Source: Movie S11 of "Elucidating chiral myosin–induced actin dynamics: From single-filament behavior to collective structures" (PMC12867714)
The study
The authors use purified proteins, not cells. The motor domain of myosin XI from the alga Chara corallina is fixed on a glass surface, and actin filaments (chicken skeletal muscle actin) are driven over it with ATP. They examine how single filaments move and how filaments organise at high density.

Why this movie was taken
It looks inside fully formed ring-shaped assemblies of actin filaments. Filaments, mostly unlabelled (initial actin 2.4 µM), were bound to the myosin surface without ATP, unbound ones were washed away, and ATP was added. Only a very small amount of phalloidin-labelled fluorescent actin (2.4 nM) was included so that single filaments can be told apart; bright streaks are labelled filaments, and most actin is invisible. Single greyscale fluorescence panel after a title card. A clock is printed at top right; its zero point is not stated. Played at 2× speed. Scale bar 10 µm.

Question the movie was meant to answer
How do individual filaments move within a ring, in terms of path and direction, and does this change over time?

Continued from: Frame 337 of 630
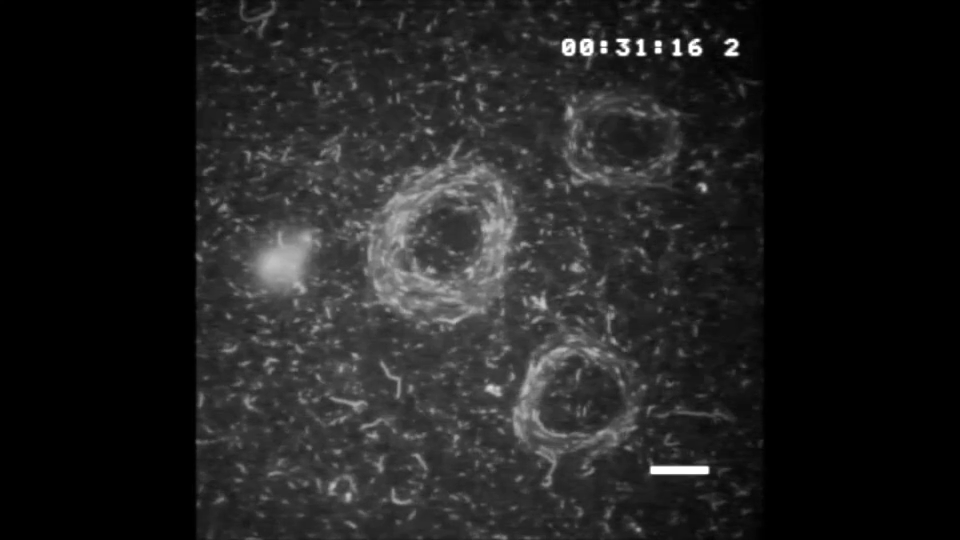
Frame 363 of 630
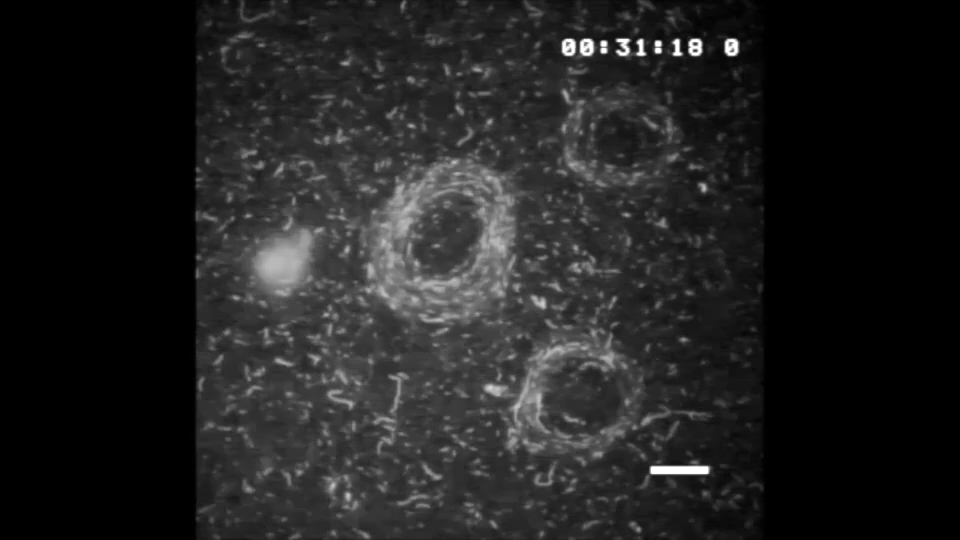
The rings go on circulating clockwise, and the lower ring completes the loss of one filament as another reaches it. Over 1.8 s on the clock, the hooked filament that had been running counterclockwise along the lower ring's edge comes free and curls up just outside the band. On the far side, the long filament advances until its front meets the outer wall, heading clockwise as viewed and thus with the ring's flow, consistent with joining.

The myosin heads also keep pushing lone filaments along their own paths. A kinked filament between the large and lower rings draws its tail into the bend while its far limb lengthens by about 2-3 µm. A neighbour travels in a different direction and curls at its leading end. Both move at roughly 1.5-2 µm/s.

The lower ring's wall flattens and splays at one corner, while the large ring's cavity becomes more elongated, probably through uneven filament flow.

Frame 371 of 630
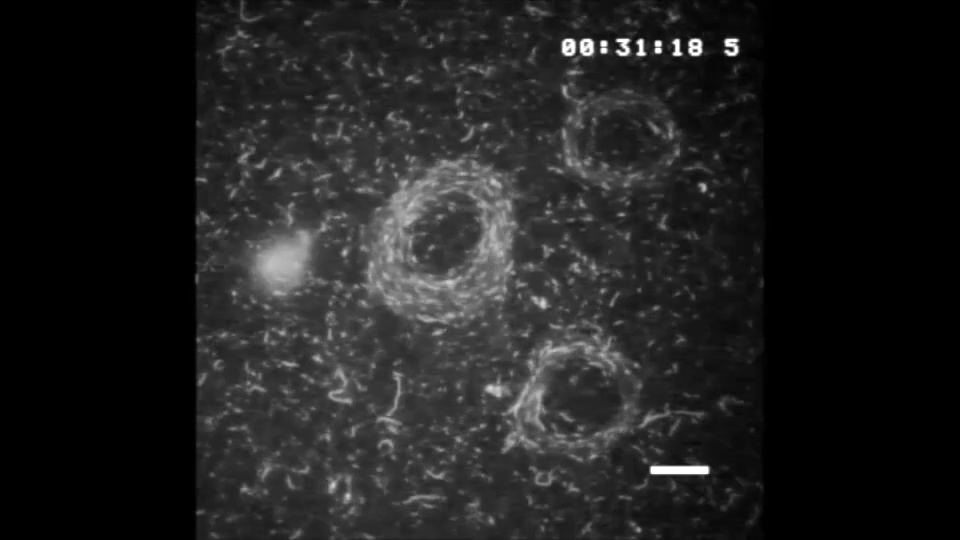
The myosin heads keep the three rings turning clockwise over this 0.5 s on the clock, their tracers advancing about 0.8 µm along the bands, close to the steady 1.6 µm/s. On the lower ring's wall facing the clump, the front of a strand that lies along the outer edge begins to poke outward where the corner is splayed; it points counterclockwise, so it may be another opposing filament about to leave.

Between the large and lower rings, one long filament loses the short cross-piece at its far end and now curves at the end nearer the lower edge of the field. Just below it, another labelled filament has curled into a hook of about 1 µm radius. This adds to the evidence that tight curling recurs among filaments outside the rings, probably because heads or unlabelled neighbours deflect the leading tip.

The large ring's cavity looks slightly rounder, so its elongation may be a passing deformation. The long filament touching the lower ring shows no clear further entry.

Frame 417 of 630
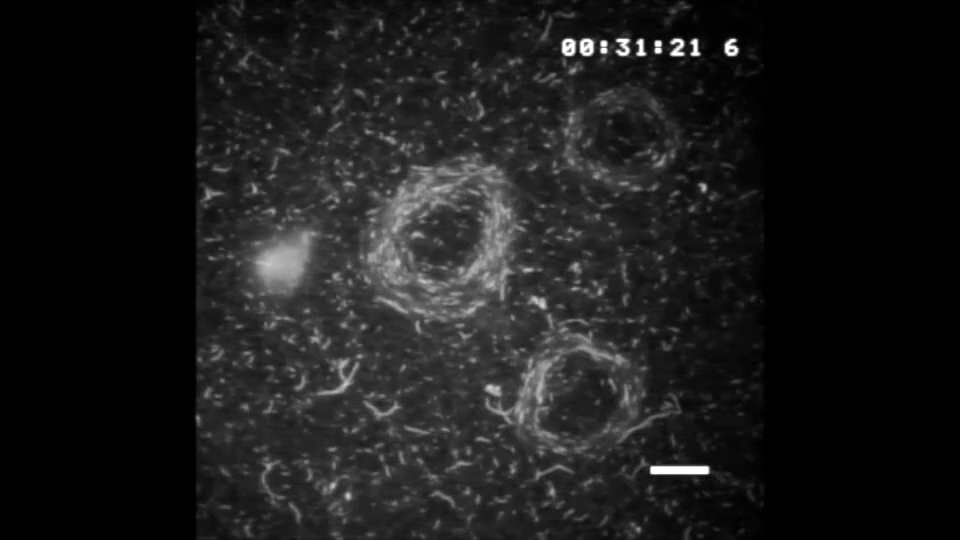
The lower ring takes in one filament that runs with its flow and releases another that runs against it. Over 3.1 s on the clock, the long filament on one side draws its far end inward by about 4 µm as its near part swings onto the outer wall. It heads clockwise as viewed, the sense in which the tracers of all three bands circulate, at about 1.6 µm/s.

On the opposite wall, a long filament slides down the outer edge counterclockwise, pushes its front out past the splayed corner and curls it around the fixed clump, while its tail still touches the band. Together these two suggest that polarity helps decide which edge filaments are kept, although two cases cannot prove it. The splayed corner rounds up again as the filament pulls away, so such distortions are repaired by continuing flow.

Between the large and lower rings, the bent filament pulls its straight limb down into the bend by about 5 µm, becoming a shallow V. Tails that could be followed move at roughly 1.3-1.7 µm/s, so filaments glide equally slowly inside and outside the bands.

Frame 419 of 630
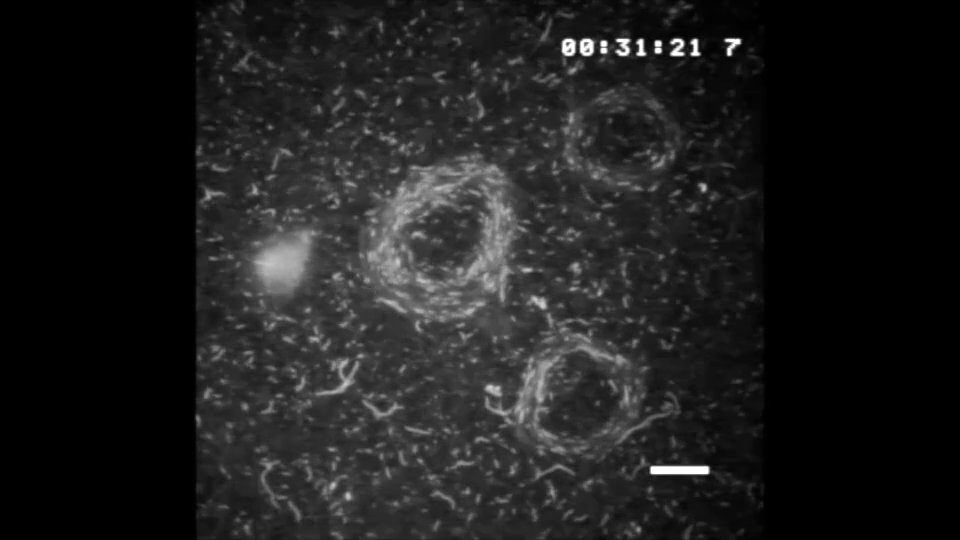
The rings and the filaments around them barely change over this 0.1 s on the clock, but the bands are not at rest: their tracers shift clockwise by about 0.2 µm, as the steady flow predicts. The filament whose outer end curls away from the lower ring still has its body against the wall, so its departure remains incomplete. The shallow V between the large and lower rings also keeps its shape.

The myosin heads are therefore still turning over ATP at an unchanged rate. Faint arcs that become more visible beside the upper ring and toward the dim edge of the field appear together with a brightening of the whole field by about a tenth, without a filament gliding in. They are better read as dim filaments lifted into view than as new actin binding or gathering into another ring.

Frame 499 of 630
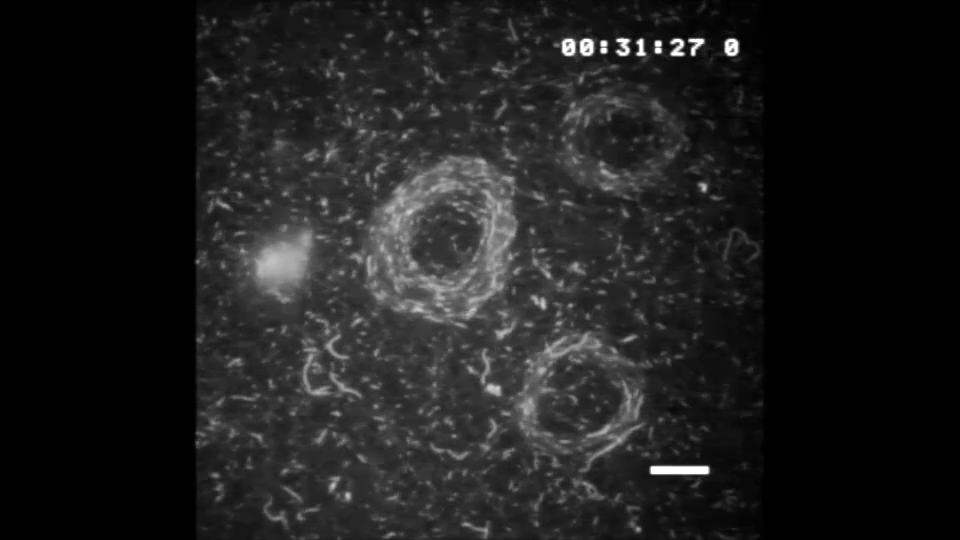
The lower ring loses an opposing filament while a co-moving one is drawn along its edge, so its outline and its clockwise flow survive a turnover of members. Over 5.3 s on the clock, the filament that had slid counterclockwise along its wall pulls its tail free, glides past a fixed bright clump and ends several micrometres outside, which completes the departure I had left open. On the opposite side, the long recruit draws its hooked tail in until most of its body lies along the outer wall. Its leading tip projects slightly from the curve, so capture may be incomplete.

The recruit runs clockwise as viewed, the same way as most band tracers, which keep circulating in all three rings at about 1.5 µm/s. The leaver had the opposite sense. This fits a ring edge that holds filaments of matching polarity and lets opposing ones go, probably through repeated collisions.

Below the large ring, a filament closes into a loop and opens again within about 3 s, so lone loops remain short-lived beside the rings. The large ring's wall bulges outward on one side, probably through uneven filament flow.

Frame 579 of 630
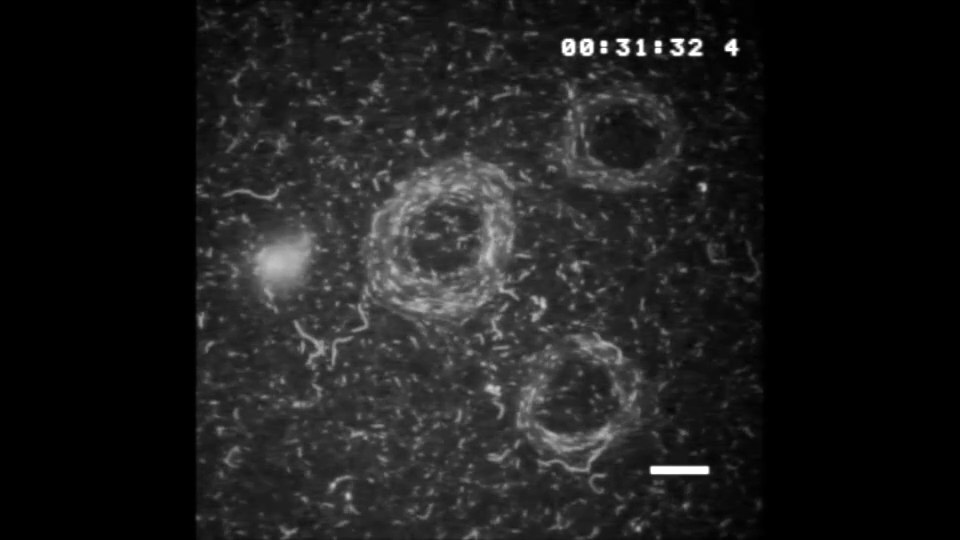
The myosin heads carry the lower ring's long recruit farther around its edge, clockwise as viewed like the band tracers beside it, without drawing it fully into the band. Over 5.4 s on the clock, its leading end turns to run beside the wall instead of escaping, and its tail follows, at about 1.5 µm/s. Its middle still bows outward, so it is guided by the ring but only loosely captured. Repeated collisions with aligned band filaments, or the filament's own tendency to curve, could keep turning it back.

Filaments also approach the large ring. One below it zigzags up to the outer wall and turns to run with the local clockwise flow. On the side facing the lower ring, a filament gliding up to the wall meets it from outside and hooks outward at the tip instead of merging. Behind it, the filament that left the lower ring hooks, straightens and glides toward the same wall. None clearly joins yet, but filaments could pass between rings this way.

The large ring's bulge smooths out and the upper ring becomes rounder, so such deformations are reversible. All three rings keep circulating clockwise at about 1.5 µm/s.

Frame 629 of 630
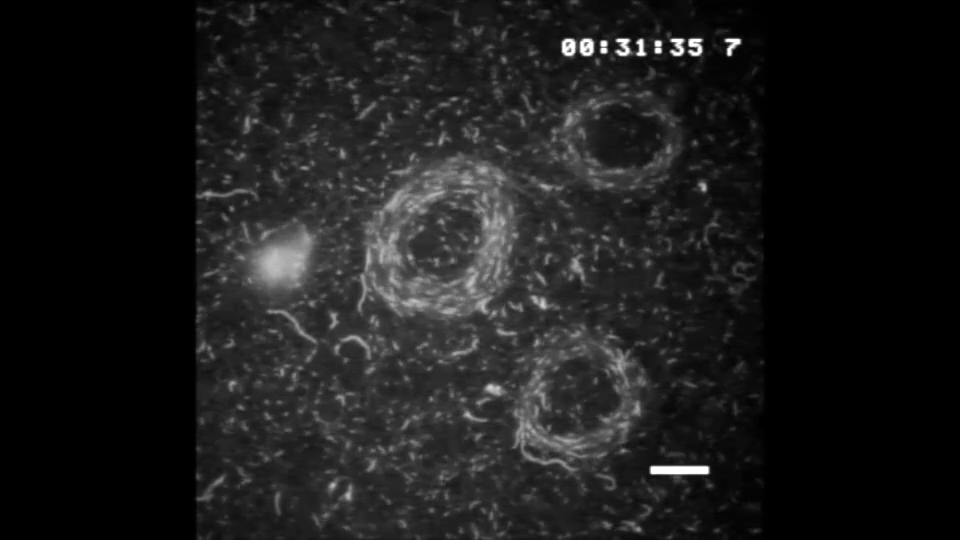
The myosin heads keep all three rings turning clockwise to the end, at about 1.5-1.6 µm/s, while filaments continue to gather at their edges. The filament reaching the large ring's outer wall straightens along it over 3.3 s on the clock, drawing its tail up by about 5 µm, and heads clockwise with the band. The zigzag I described as one filament was probably two, because a separate piece stays outside and bends into an arc. On the wall facing the lower ring, the filament that had left that ring points nearly straight in, and its outer part shortens to a stub. That supports transfer between rings, although its course inside the crowd is lost.

The lower ring's long recruit rounds a corner: its front turns along the wall while its tail advances about 5 µm, again near 1.5 µm/s. Both clearly followed edge filaments run clockwise as viewed, like most tracers in the bands, and neither reverses. This shared polarity is probably enforced by collisions with aligned neighbours.

The circulation has neither slowed nor changed sense during the recording. At this speed a lap along the middle of a band takes roughly 30-40 s, at least as long as the 30 s recorded, so repeated laps by one filament are untested.

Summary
Surface-fixed myosin XI motor domains spend ATP to push actin filaments along the glass, each probably pointed end first. From about 00:31:06 to 00:31:35.7 on the clock, three rings already present persist as crowded bands of mostly 1-3 µm filaments. All three circulate clockwise as viewed at 1.5-1.6 µm/s, without slowing or changing sense. They are surrounded by sparser filaments with mixed headings that glide at the same speed. Some long ones curl tightly and later open.

The lower ring is kinked inward near 00:31:10, rounds up, splays at one corner near 00:31:18 and recovers. Two long filaments that run counterclockwise along its outer wall slide off and leave, the first by about 00:31:17.5 and the second by about 00:31:24-27. A long recruit swings onto its outer wall after 00:31:18 and follows it clockwise until the end. In the last 3 s, a filament aligns clockwise along the large ring's wall. The rings are therefore best read as moving, largely polar collectives, probably held together by collisions, crowding and a tendency of the filaments to curve clockwise, with exchange at their edges.

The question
Filaments in the bands glide along the circumference throughout (frames 181-629), so the path is circular. The direction is predominantly clockwise in every ring: about 95% of the moving tracers that could be followed in the large ring, and a little over 80% in the two smaller ones. Most of the rest run counterclockwise through the same band, so circulation is strongly biased but not uniform. Just 4-7 µm outside the bands neither sense dominates clockwise (roughly 35% against 40-45%), so the order belongs to the ring and not to the whole surface. It does not change over 30 s: speed and sense are the same in every interval. Individual tracers were followed for several seconds, some for about 10 µm or more of arc, with no convincing reversal. A lap takes about 30-40 s along the middle of a band, so repeated laps by one filament are untested.

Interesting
1. Edge filaments seem to be sorted by polarity. Both long filaments seen leaving the lower ring ran against its flow, while its recruit and the one aligning on the large ring ran with it. I am fairly sure of the directions, but four cases are few, and a strand also joined the lower ring's wall counterclockwise. Scoring many encounters by approach direction would test it. One filament that left the lower ring reached the large ring, so transfer is likely but its entry is not certain.

2. All three rings share one handedness, so chance is a poor explanation. Short filaments outside the bands also veer clockwise on average, with a mean curvature equal to a circle of about 7 µm radius, close to that of the rings (7-10 µm to mid-band). In Movie S1, sparse filaments on the same motor veer clockwise more tightly, about 3-4 µm. A built-in curve of each filament's path, combined with collisions, is therefore a likely cause; single long filaments can still turn the other way. Changing that curvature should change ring size.

3. Filaments glide at the same 1.5-1.6 µm/s inside and outside the bands, so crowding in the ring itself does not slow them. This is about half the 3.3 µm/s of the sparse filaments in Movie S1. It is far below the roughly 20 µm/s estimated for the full-length motor, because a motor domain without its neck has a short lever arm and moves actin at only a few µm/s (PMC8872768). Overall actin density, temperature or the preparation could explain the remaining difference. Sparse and dense actin on one surface would separate them.

4. Ring walls kink, splay and recover within seconds while the circulation goes on. Uneven filament flow may deform them and alignment may restore them. The changes are clear, the cause a guess. Tracking wall shape with local tracer flow would test it.

